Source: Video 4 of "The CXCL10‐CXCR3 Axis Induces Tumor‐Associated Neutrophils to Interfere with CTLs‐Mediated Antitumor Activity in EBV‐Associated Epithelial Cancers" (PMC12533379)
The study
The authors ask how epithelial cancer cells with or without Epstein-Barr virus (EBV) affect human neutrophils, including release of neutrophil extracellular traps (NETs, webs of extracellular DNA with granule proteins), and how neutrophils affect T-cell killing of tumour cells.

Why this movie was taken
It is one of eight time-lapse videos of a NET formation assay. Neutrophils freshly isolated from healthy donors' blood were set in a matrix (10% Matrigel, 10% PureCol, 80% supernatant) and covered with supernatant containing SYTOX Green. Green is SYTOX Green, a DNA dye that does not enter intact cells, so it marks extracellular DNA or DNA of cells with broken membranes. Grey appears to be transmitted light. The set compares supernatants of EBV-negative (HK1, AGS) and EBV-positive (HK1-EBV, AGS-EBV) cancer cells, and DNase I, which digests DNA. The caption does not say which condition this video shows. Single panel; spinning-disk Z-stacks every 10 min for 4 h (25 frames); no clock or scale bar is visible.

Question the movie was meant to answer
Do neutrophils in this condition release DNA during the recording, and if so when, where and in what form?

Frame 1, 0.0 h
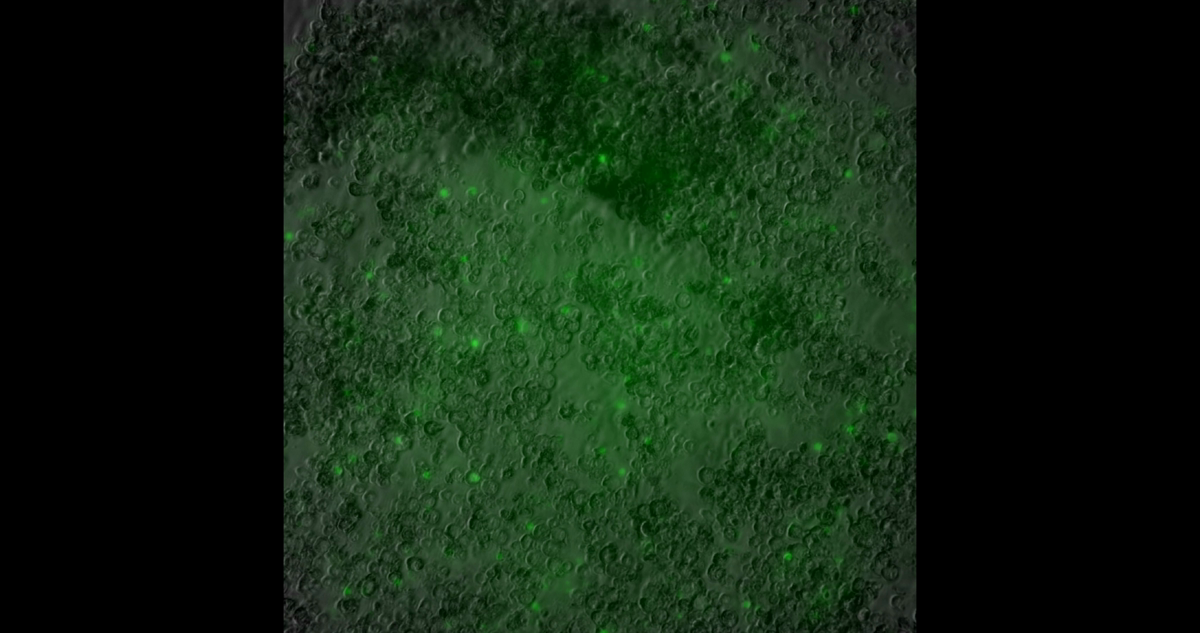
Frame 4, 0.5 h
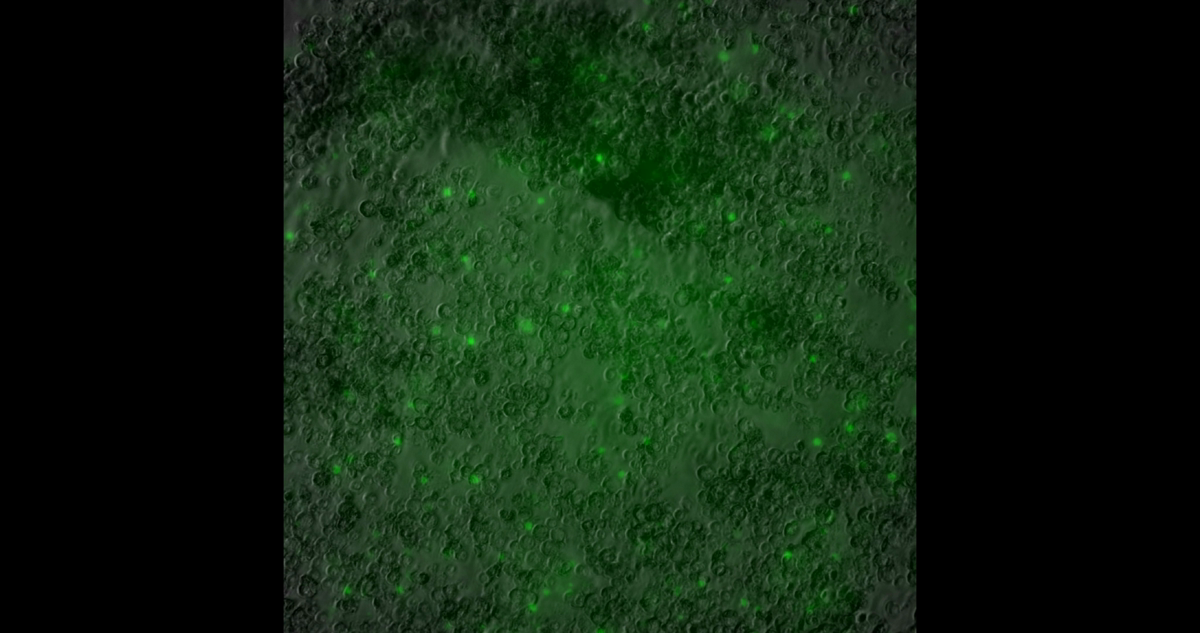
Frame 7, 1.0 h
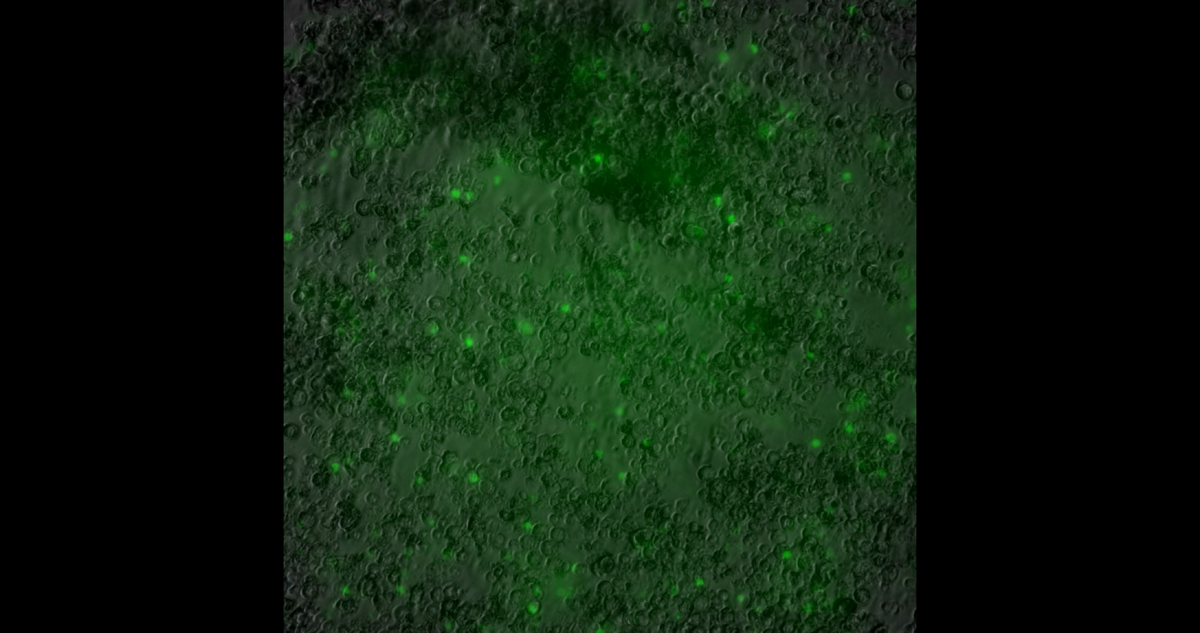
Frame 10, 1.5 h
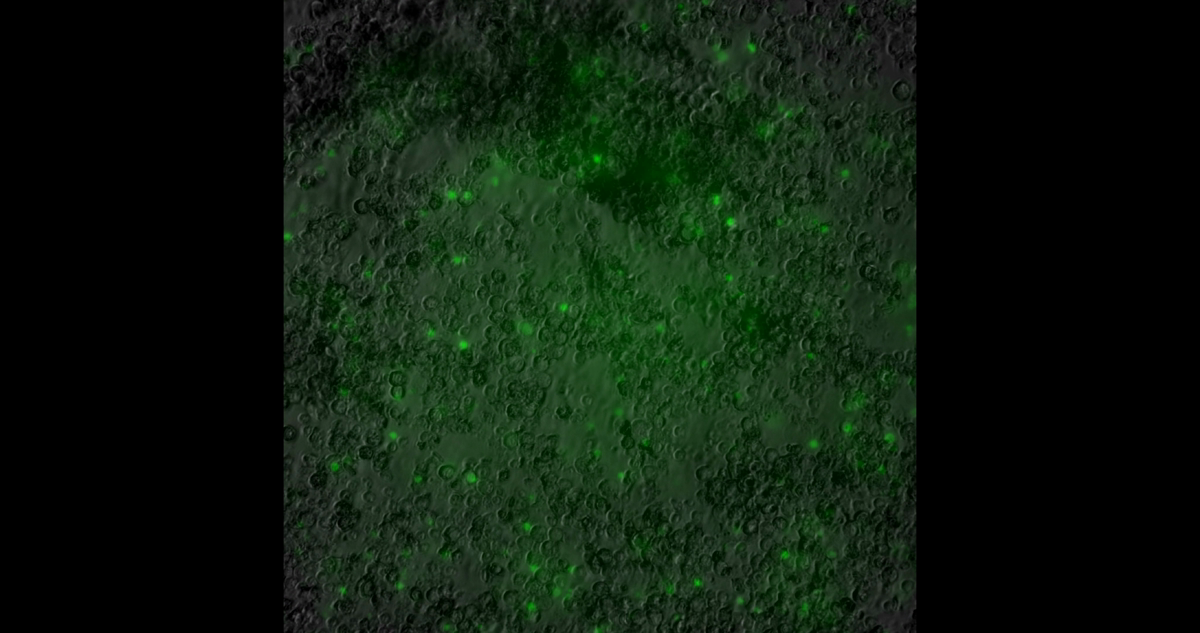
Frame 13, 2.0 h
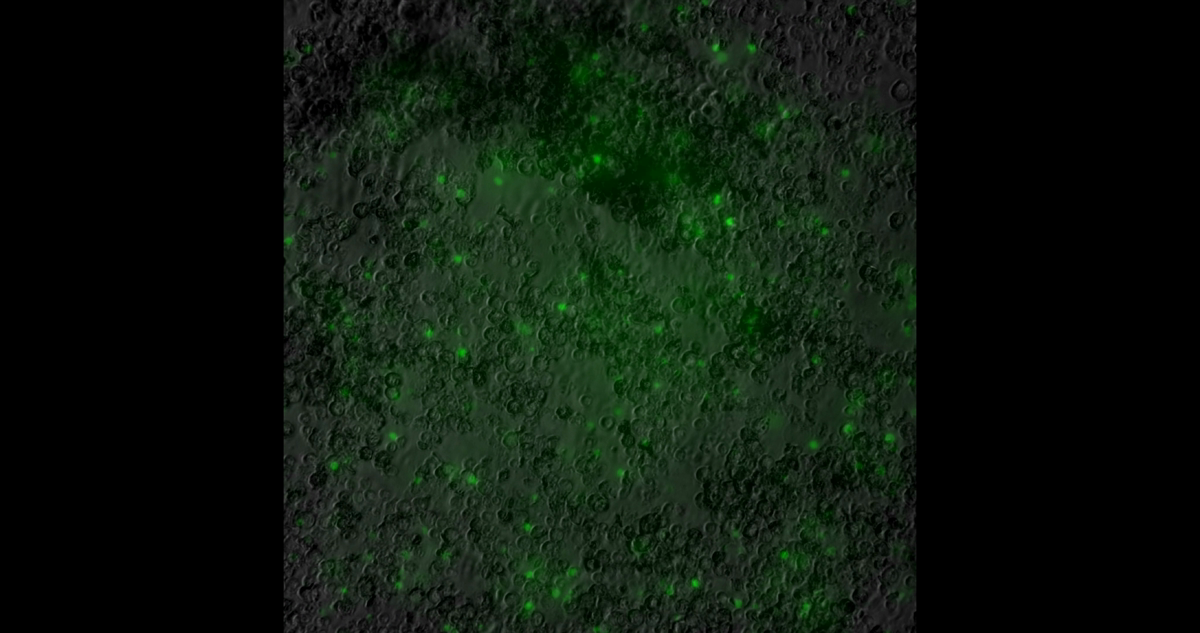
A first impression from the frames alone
A SYTOX-positive cell seems to jump more than two cell widths in ten minutes, then stay still for three hours. Frames: a compact positive spot holds its place from 0.0 to 0.7 h and looks slightly elongated and shifted at 0.8 h. By 1.0 h it is gone. A similar spot, absent before, sits more than two cell widths away toward the pair and stays there to the end. The notes do not record this. Knowledge: a cell with an open membrane should not crawl, while live neutrophils cover such a distance in minutes. Inference: a live phagocyte may have carried the dead cell or its nucleus, or a dye-permeable cell or cell remnant may still have been motile. One spot leaving focus while another became permeable would look the same.

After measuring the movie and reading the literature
A stained dead cell may have shifted once
One DNA-dye-positive spot vanished and a similarly bright one appeared almost three cell widths away ten minutes later; this may be one dead cell or nucleus being moved, but a chance pairing of two objects cannot be excluded and nothing in the movie shows what would have moved it.

Neutrophils whose membranes have opened take up SYTOX Green and should no longer crawl. The first reader saw one such spot apparently relocate between two frames taken ten minutes apart.

The decisive tests, other Z planes and faster imaging with a membrane label, cannot be run on these flattened files. The long-jump chance test does not clearly exclude coincidence.

What is seen, once, is solid. A compact spot present for six frames is absent at 1.0 h. In that frame an equally compact spot appears about 47 px away, where nothing compact had been, and remains to 4.0 h with slow wandering. Integrated brightness is similar (2679 and 3042, then 2401 and 2639). Neighbouring positive spots did not jump, so it is not stage drift. The reported elongation is no greater than earlier, and the preliminary shift points away from the new site.

Is it one object? Under strict criteria the movie has five abrupt losses and twelve gains, and three losses have a matched gain in the next frame. Two of those pairs are 11-14 px apart; such short relocations exceed chance under all five settings (p 0.028 or less). The long class has one member, with p between 0.048 and 0.222 by setting. The detector recovered 11 of 15 injected jumps. I put one relocated object at about 53% and two objects at about 40%.

What could have moved it is untested. Cells nearby rearrange in transmitted light, but local change at that moment is no greater than at other times and places. A granular cell near the first position disappears and one appears near the second, yet neither overlaps the spot, the offset changes, and another cell could be its source. Channels are registered in Videos 2 and 5; the test was uninformative here. Self-propelled crawling by a permeable cell has no positive support.

None of five other movies has long jumps above chance, although most offer very few losses to test. Conditions are not assigned in the text read, so nothing follows about EBV or DNase I.

The paper uses the movies for NET extrusion and reports no such movement in the passages searched or in Figure 3. Figure S3A could not be opened. Neutrophils engulfing dead neutrophils and nuclei are already described. What remains is one ambiguous event and a practical caution: stained spots in this movie can shift by about a cell width between frames, so a loss plus a gain need not be two deaths.

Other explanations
1. Two different objects, A lost from focus or detached and B newly permeable or entering the imaged depth: about 40%. For: gains are frequent (12-41 by setting), chance of a long pair up to 22%, event selected by eye, no Z planes. Against: flux match, B appears fully bright in one step, p 0.048-0.113 with three of five settings.
2. Carriage or engulfment by a live neutrophil (a subset of the best explanation, about 15%). For: a dark granular cell about 15 px above A is gone at frame 7 and a granular cell appears about 20 px from B. Against: offset changes from about (0,-15) to (-13,-18); an elongated cell at (495,172) in frame 6 is as good a source; neither overlaps the spot. Videos 2 and 5 have zero channel offset; the same test gave no usable peak in this movie.
3. Dye-permeable cell or nucleated remnant crawling by itself: about 5%. Against: nearly stationary before and after; no polarised body at the spot.
4. Drift, display or repeated-frame artefact: about 2%; against, neighbouring spots stay put and frames differ.

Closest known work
Nearest opened: PMC1716176 (passages): in inflamed mouse lung, neutrophils contain engulfed apoptotic neutrophils, nuclei and debris (electron microscopy). Same: possible carrier and cargo. Differs: fixed samples, no transport seen. PMC10787834 (passages): review of neutrophil 'cannibalism'. PMC5302790 (passages): human neutrophils engulf apoptotic cells in vitro, reduced by cytochalasin D; it says normal serum is needed. PMC8298094 (passages): live imaging of DNA-positive debris at zebrafish neutrophil swarms. PMC13419584 and PMC13105093 (abstracts only): motile or functional neutrophil remnants without nuclei, which would not carry a stained nucleus. Left as new: only one possible displacement of a stained spot in a NET assay, without a shown cause.

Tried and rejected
My first reading, that chance was unlikely (3-8%), was weakened: it pooled short with long distances and assumed uniform positions. Keeping positions and permuting times, the long class alone gives p 0.048-0.222. Channel-offset tests in this movie gave no usable peak, so the granular carrier was not accepted. Step sizes across six movies (median 1.0 px, 0.1-0.6% above 8 px) cannot see the jump because the linker is capped at 15 px. Elongation as a sign of motion was rejected.

